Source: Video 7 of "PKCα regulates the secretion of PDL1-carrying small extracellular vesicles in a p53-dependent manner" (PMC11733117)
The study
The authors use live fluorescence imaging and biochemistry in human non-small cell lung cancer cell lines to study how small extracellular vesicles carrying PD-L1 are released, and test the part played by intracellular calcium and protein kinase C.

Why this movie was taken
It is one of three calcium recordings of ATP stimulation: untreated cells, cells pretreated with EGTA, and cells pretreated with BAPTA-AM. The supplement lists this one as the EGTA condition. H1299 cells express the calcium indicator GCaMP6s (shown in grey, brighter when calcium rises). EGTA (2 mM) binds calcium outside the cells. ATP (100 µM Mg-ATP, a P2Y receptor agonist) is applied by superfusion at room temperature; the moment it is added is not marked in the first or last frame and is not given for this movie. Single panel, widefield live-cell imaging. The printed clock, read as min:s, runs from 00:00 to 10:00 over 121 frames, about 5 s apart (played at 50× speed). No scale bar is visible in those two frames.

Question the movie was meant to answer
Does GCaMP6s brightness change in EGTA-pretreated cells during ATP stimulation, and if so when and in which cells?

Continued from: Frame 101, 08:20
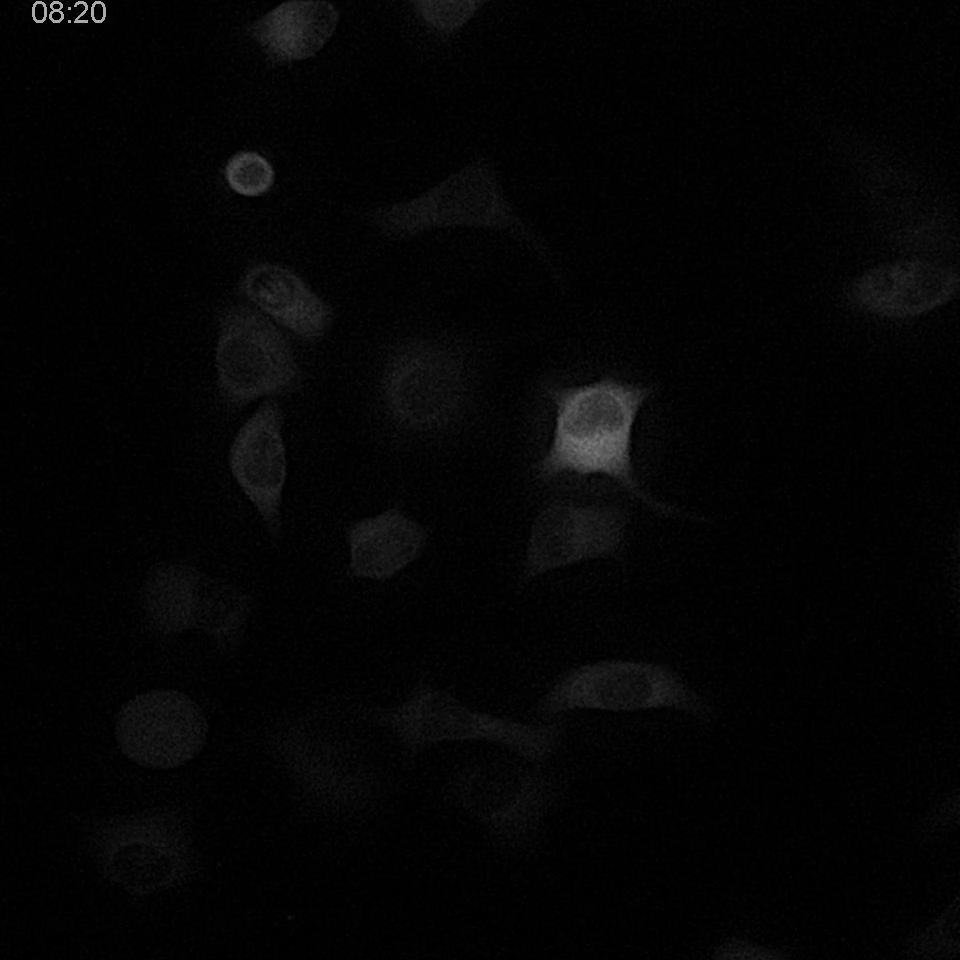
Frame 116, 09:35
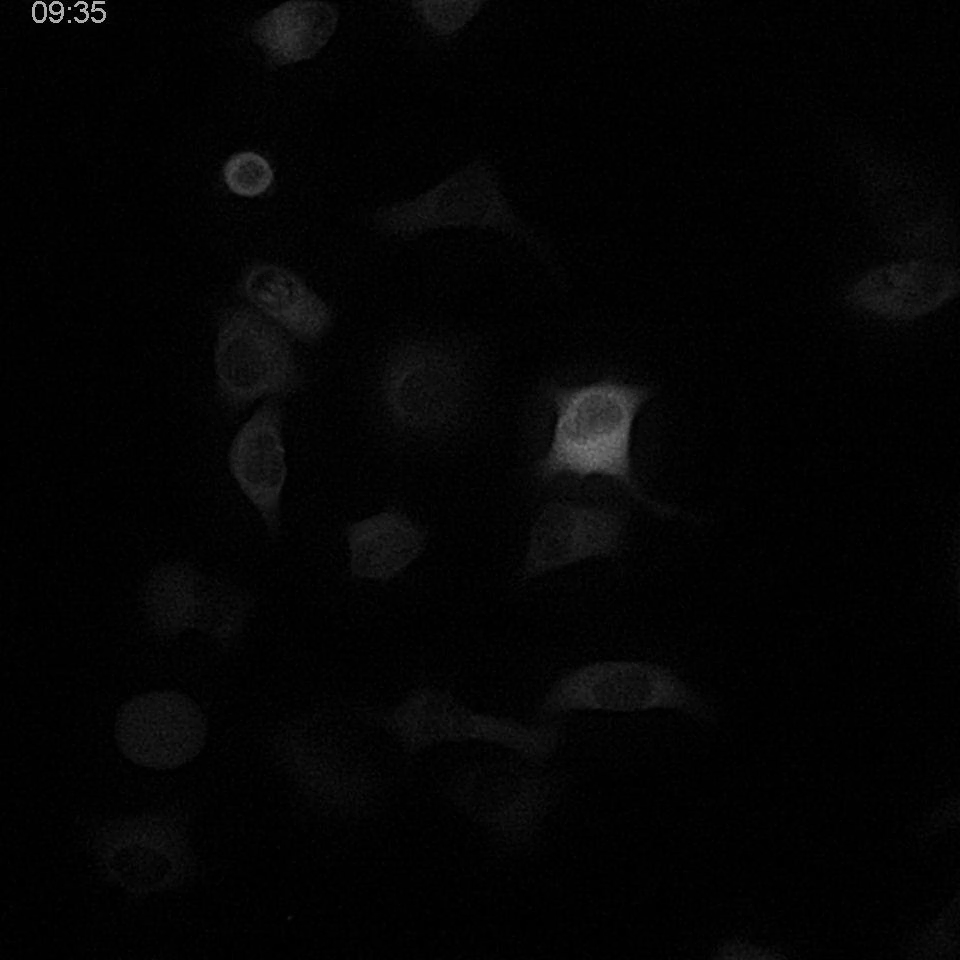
The cells keep cytosolic calcium at rest until 25 s before the end: no cell shows a GCaMP6s transient, and no flash or wave appears and fades. If ATP arrived at 03:00, as the companion recordings suggest, this is now about six and a half minutes of failure to respond rather than prolonged baseline.

Two explanations lead: the response in these cells depends mainly on calcium entry, or EGTA has left too little ER calcium for IP3 to release. Other cells would have led one to expect some response from stores: gastric cancer AGS cells and bladder urothelial cells still raise calcium to ATP without outside calcium (PMC6584115, PMC6834637). Entry need not follow store emptying; ATP-gated P2X channels, if H1299 cells have them, would also lose their calcium supply. The untreated cells' strong response makes EGTA the probable cause, but does not separate these routes.

The small round cell keeps its dark centre and bright rim without narrowing further, which weakens the suggestion of shrinkage. The multipolar cell's process fades again while its body stays anchored, more consistent with focus than retraction.

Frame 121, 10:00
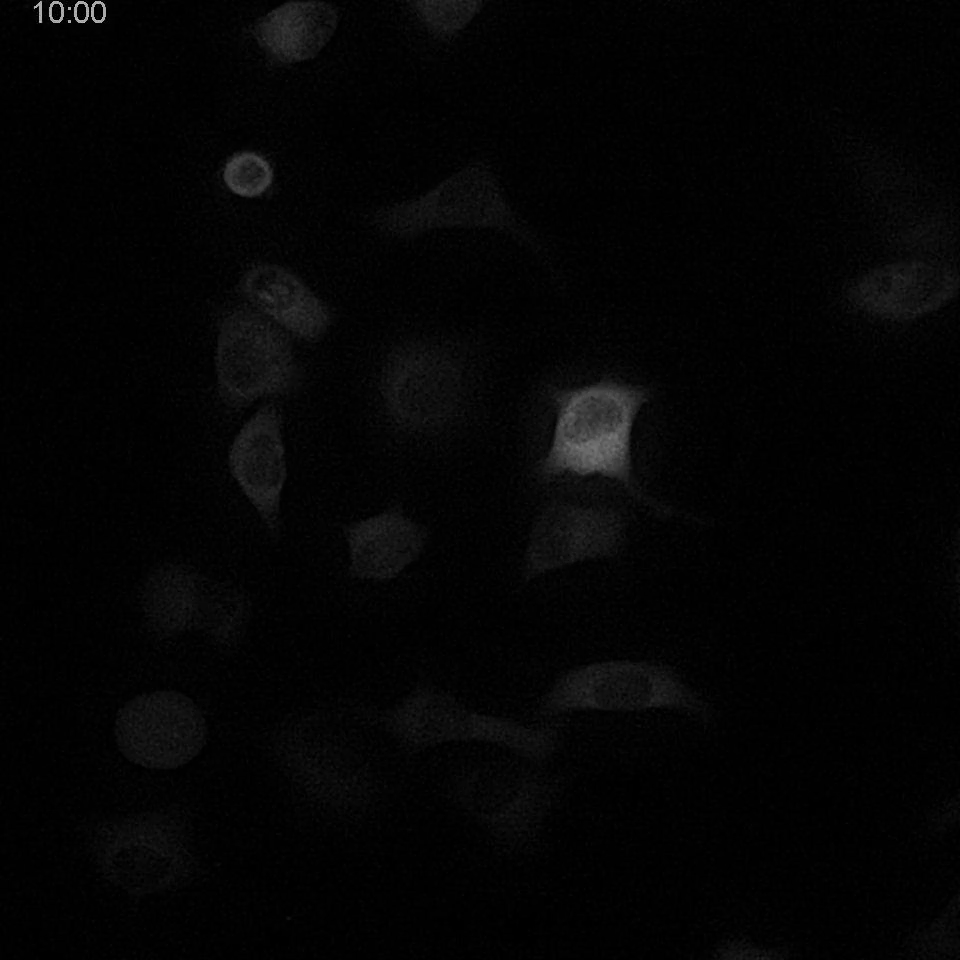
The cells finish with cytosolic calcium still at rest: GCaMP6s gives no response in any of them over the last 25 s, and the small flickers between neighbouring frames do not build into a transient. The movie's answer is therefore that no cell, dim or bright, gives a visible calcium transient in ten minutes under EGTA. The slower changes, early shared dimming, the field-wide refocus near 05:00 and the multipolar cell's gradual regain of brightness as it narrows, lack the speed and size of the response seen in untreated cells.

If ATP reached them, the cells are missing the calcium signal that would recruit conventional protein kinase C, and any vesicle release depending on it would probably be reduced; this movie measures neither. The silence fits a response needing outside calcium, but it does not prove that entry is the main source, because EGTA may also have emptied the ER. Restoring calcium, or an ionophore at the end, would show whether these particular cells and their sensor could still respond. They remain intact and attached, so gross damage is an unlikely explanation.

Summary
In other cells, ATP acting on Gq-coupled P2Y receptors makes IP3, which releases ER calcium; emptied stores then trigger calcium entry. Together with diacylglycerol, the calcium recruits conventional protein kinase C. EGTA outside should stop entry and may also slowly drain the ER.

Here the H1299 cells gave no calcium transient from 00:00 to 10:00, and no wave or oscillation appeared. ATP probably arrived at 03:00: a faint field-wide haze steps up then in all three recordings, and untreated cells brighten from 03:05. The bright multipolar cell was bright from the start, probably through high sensor expression or raised resting calcium. Nearly all cells dimmed early, typically by about 14% by 02:05, then levelled off. Between 04:50 and 05:10 outlines sharpened and most cell bodies brightened by about 5% together, with a small field shift, so this was refocusing. The multipolar cell later regained brightness slowly as it narrowed. Cells stayed attached and kept their sensor. The usual ATP calcium signal was absent or below detection.

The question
No GCaMP6s transient is visible in any EGTA-pretreated cell, so there is no response time or responding cell to name. Apart from the shared refocus, no brief whole-cell deviation exceeds about 7%. The changes that do occur are early shared dimming, the refocus and slow drifts in single cells.

The companions make the silence meaningful. In the untreated recording nearly all cells brighten at 03:05-03:10, most by 4-17 times; under BAPTA-AM only a few cells rise, later and less. The sensor therefore works in this line, and EGTA is the probable cause of the silence. Limits remain: ATP arrival here is inferred, no cell in this field proves it could respond, small local signals could be missed, and there is one recording per condition. Blocked entry and drained stores remain unseparated. Some ATP-stimulated cells respond from stores without outside calcium (PMC6584115, PMC6834637), so drained stores deserve a direct test.

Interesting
1. Before 03:00 the cells dim more under EGTA than untreated. By 02:05 the typical loss is about 7% untreated, 14% with EGTA and 29% with BAPTA-AM. This order fits falling resting calcium as chelation deepens. Confidence is low, because bleaching and illumination could differ between single recordings. A ratiometric sensor, a calcium-insensitive co-expressed protein and an ER calcium sensor would separate these.

2. The multipolar cell slowly contracts. Its outline area falls by about 15% over ten minutes, and refocusing near 05:00 does not restore it, while its cytoplasm regains nearly its starting brightness. Sensor gathering in a thicker body explains most of this; a slow calcium rise could add to it. The polygonal cell to its lower left looks more angular. The small round cell's narrowing, in contrast, largely reverses on refocus and is not good evidence of shrinkage. Reduced adhesion under low calcium is possible, with low to moderate confidence. Membrane-labelled confocal stacks, with and without EGTA, would test it.

3. The large round cell at the lower left shows nearly uniform sensor without a clear nuclear shadow throughout. Cytoplasm above and below its nucleus may mask it, or sensor may have entered the nucleus, which in neurons goes with attenuated responses (PMC4846379). Masking is likelier, with moderate confidence. Nuclear and viability dyes with confocal sections would decide.

